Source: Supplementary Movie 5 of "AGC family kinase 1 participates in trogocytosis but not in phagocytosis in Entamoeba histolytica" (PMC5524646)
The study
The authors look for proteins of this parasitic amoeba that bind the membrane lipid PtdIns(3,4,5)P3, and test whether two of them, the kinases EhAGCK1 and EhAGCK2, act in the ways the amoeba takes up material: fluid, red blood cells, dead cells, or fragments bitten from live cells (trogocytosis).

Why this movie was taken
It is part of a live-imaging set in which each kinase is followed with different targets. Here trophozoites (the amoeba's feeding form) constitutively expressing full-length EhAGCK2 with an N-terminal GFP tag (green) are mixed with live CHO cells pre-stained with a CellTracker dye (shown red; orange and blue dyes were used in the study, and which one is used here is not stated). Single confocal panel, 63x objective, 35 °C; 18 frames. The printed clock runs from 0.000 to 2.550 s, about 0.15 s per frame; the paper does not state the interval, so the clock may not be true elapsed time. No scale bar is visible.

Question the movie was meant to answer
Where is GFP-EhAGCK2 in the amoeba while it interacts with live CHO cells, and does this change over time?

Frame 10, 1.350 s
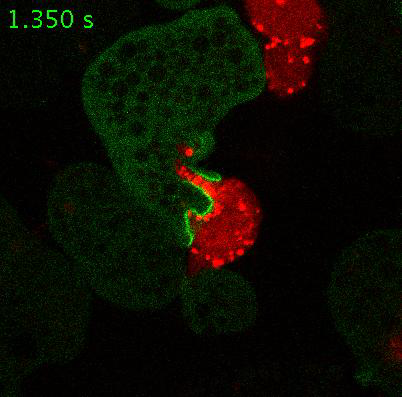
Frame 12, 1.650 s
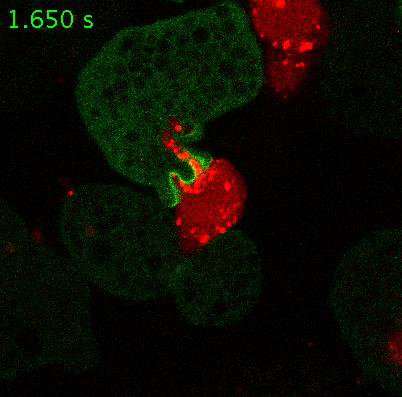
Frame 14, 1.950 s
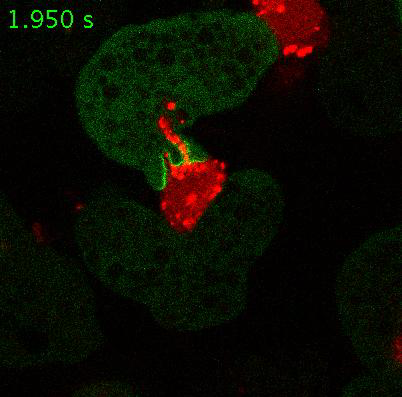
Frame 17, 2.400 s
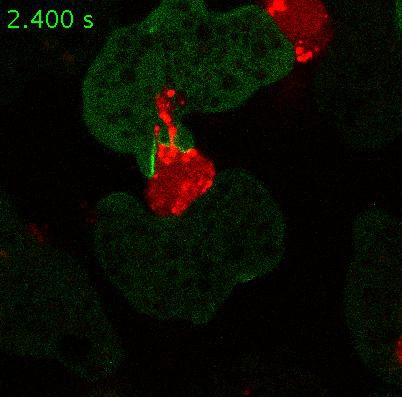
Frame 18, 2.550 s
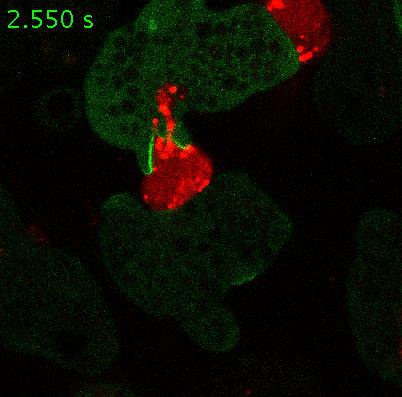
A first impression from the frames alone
The second bite becomes lopsided: EhAGCK2 stays on the outer arm and fades on the inner side. Seen: in frames 9-11 the kinase lines both sides of the second cup. As the cup narrows into a strand, a straight bright line remains on the outer arm, curling round its tip, while the line on the inner side and intervening lobe falls away. Both sides face the same prey and belong to the same bite, so prey contact alone does not explain the difference. Inference: the outer arm may still be advancing over the prey while the inner wall has stopped, so the kinase may mark membrane state rather than the whole cup. The straightness also suggests a taut wall. Membrane tilt or folding could exaggerate the contrast.

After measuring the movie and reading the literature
Kinase fades from one wall of a bite
In one amoeba taking two neighbouring bites from a live cell, a lipid-binding kinase that first coats both walls of the second bite later fades from the wall between the bites but stays on the outer arm; the cause was not tested.

The amoeba in this movie takes two neighbouring bites from one live CHO cell, with a lobe of amoeba between them. The first reader noted that EhAGCK2 lines both walls of the second bite and later stays on the outer arm only. In this single event the pixels support that. With background-subtracted signal integrated across each wall, the outer/inner ratio is near 1 in frames 8-12, 1.2-1.35 in frames 13-15, and 2.0-2.75 in frames 16-18. The inner wall lost about 60% of its excess; the outer arm ended about where it began.

The mechanism is untested. There is no z-stack, membrane dye or lipid sensor, and no other movie has a double bite. By eye, none of three other EhAGCK2 live-cell events in the supplementary montages clearly shows one wall clearing.

Simple artefacts do not explain the difference. The outer line is not broadly saturated, the inner line weakens without broadening, and red signal beside the inner wall does not rise as the walls diverge. A lobe only about 10 pixels wide could still have slipped from focus; the authors themselves say such tunnels shift planes.

The reader inferred an arm still advancing and an inner wall that had stopped. In prey-registered coordinates the lobe tip withdrew about 10 pixels, mostly as its kinase fell, while the arm tip moved about 6 pixels forward. So the inner side appears to pull back rather than stop. The advance is small, and a second measure shows none. The notch end of the outer line is bright without moving, so advance alone does not set the signal. The right flank of the first bite also faded, to about 60% in frames 16-17, recovering partly in frame 18; this counts against a rule that flanks always keep the kinase.

In Movie 7 the same kinase around a dead cell fades at the base (161 to 77) while the rim stays bright, but that cup is uneven early and moves in focus, so it is a loose parallel.

The paper prints these frames in Fig. 7d but describes only recruitment at contact and tunnel and loss after closure; its scheme is symmetric. EhPTEN1 at the leading edge of Entamoeba cups and local PIP3 retention or fading in Dictyostelium are close relatives. I judge it a real but single event, a new case of a known kind. Many double bites imaged in 3D with a membrane dye and a PtdIns(3,4,5)P3 sensor would decide it.

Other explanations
1. Geometry or focus (about 27%): the late lobe is only about 10 px wide and may tilt or slip out of plane; the authors say tunnels keep shifting planes. For: the lobe shrinks and merges with neck walls. Against: integrated signal falls with peak without broadening, and the lobe/prey boundary stays visible. Not excluded without z.
2. Kinase simply leaves with age or neck closure (about 15%), as the paper says for new trogosomes. For: the second strand is thin or broken in the plane by f17-18; right flank also fades. Against: the faded lobe front still faces the prey body.
3. Folding or tension brightening the straight arm (about 3%): outer excess at f18 (483) does not exceed f10 (503). Tautness untested.
4. Saturation, bleaching, colour overlap: not supported by checks.

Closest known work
Nearest: PMC5524646 (opened, source): same frames; contact/tunnel recruitment and loss after closure. Left as new: that the two walls of one cup part company while the cup is still next to the prey, in one event.
PMC9122207 (opened by passages): GFP-EhPTEN1 at the tip of the leading edge of dead-cell cups and around the trogocytic tunnel, leaving after closure. Same parasite and transient, uneven cup; differs in protein (PtdIns(3,4,5)P3 phosphatase), no wall-to-wall comparison.
PMC7614961 (opened by passages): Dictyostelium macropinocytic cups; after base closure much of the PIP3 domain stays on the surface, and failed cups fade. Same idea of local retention/loss; differs in organism, fluid uptake, reporter.
PMC6563779 (opened by passages): review placing EhAGCK2 near the contact site and proximal tunnel; no sidedness.
PMC11642994 (opened by passages): biochemistry; both kinases transient.
PMC7197785 (search abstract only): EhC2B at tips of phagocytic cups.

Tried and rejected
My earlier wording that both flanks keep the kinase: withdrawn, since the right flank fell to about 60% in f16-17. My earlier statement that the Movie 7 cup starts near-even: withdrawn (105-233 at f2). First contours with misread coordinates in f15 and f18: redone in a check. Tip-to-prey-bottom distance: no consistent advance, shape-sensitive. Movie 4 unequal walls (211 v 114 at f2, 172 v 139 at f12): another kinase, becoming more equal, so not a repeat. Tautness: not testable. Saturation, bleaching, red overlap, tilt smear: not supported.

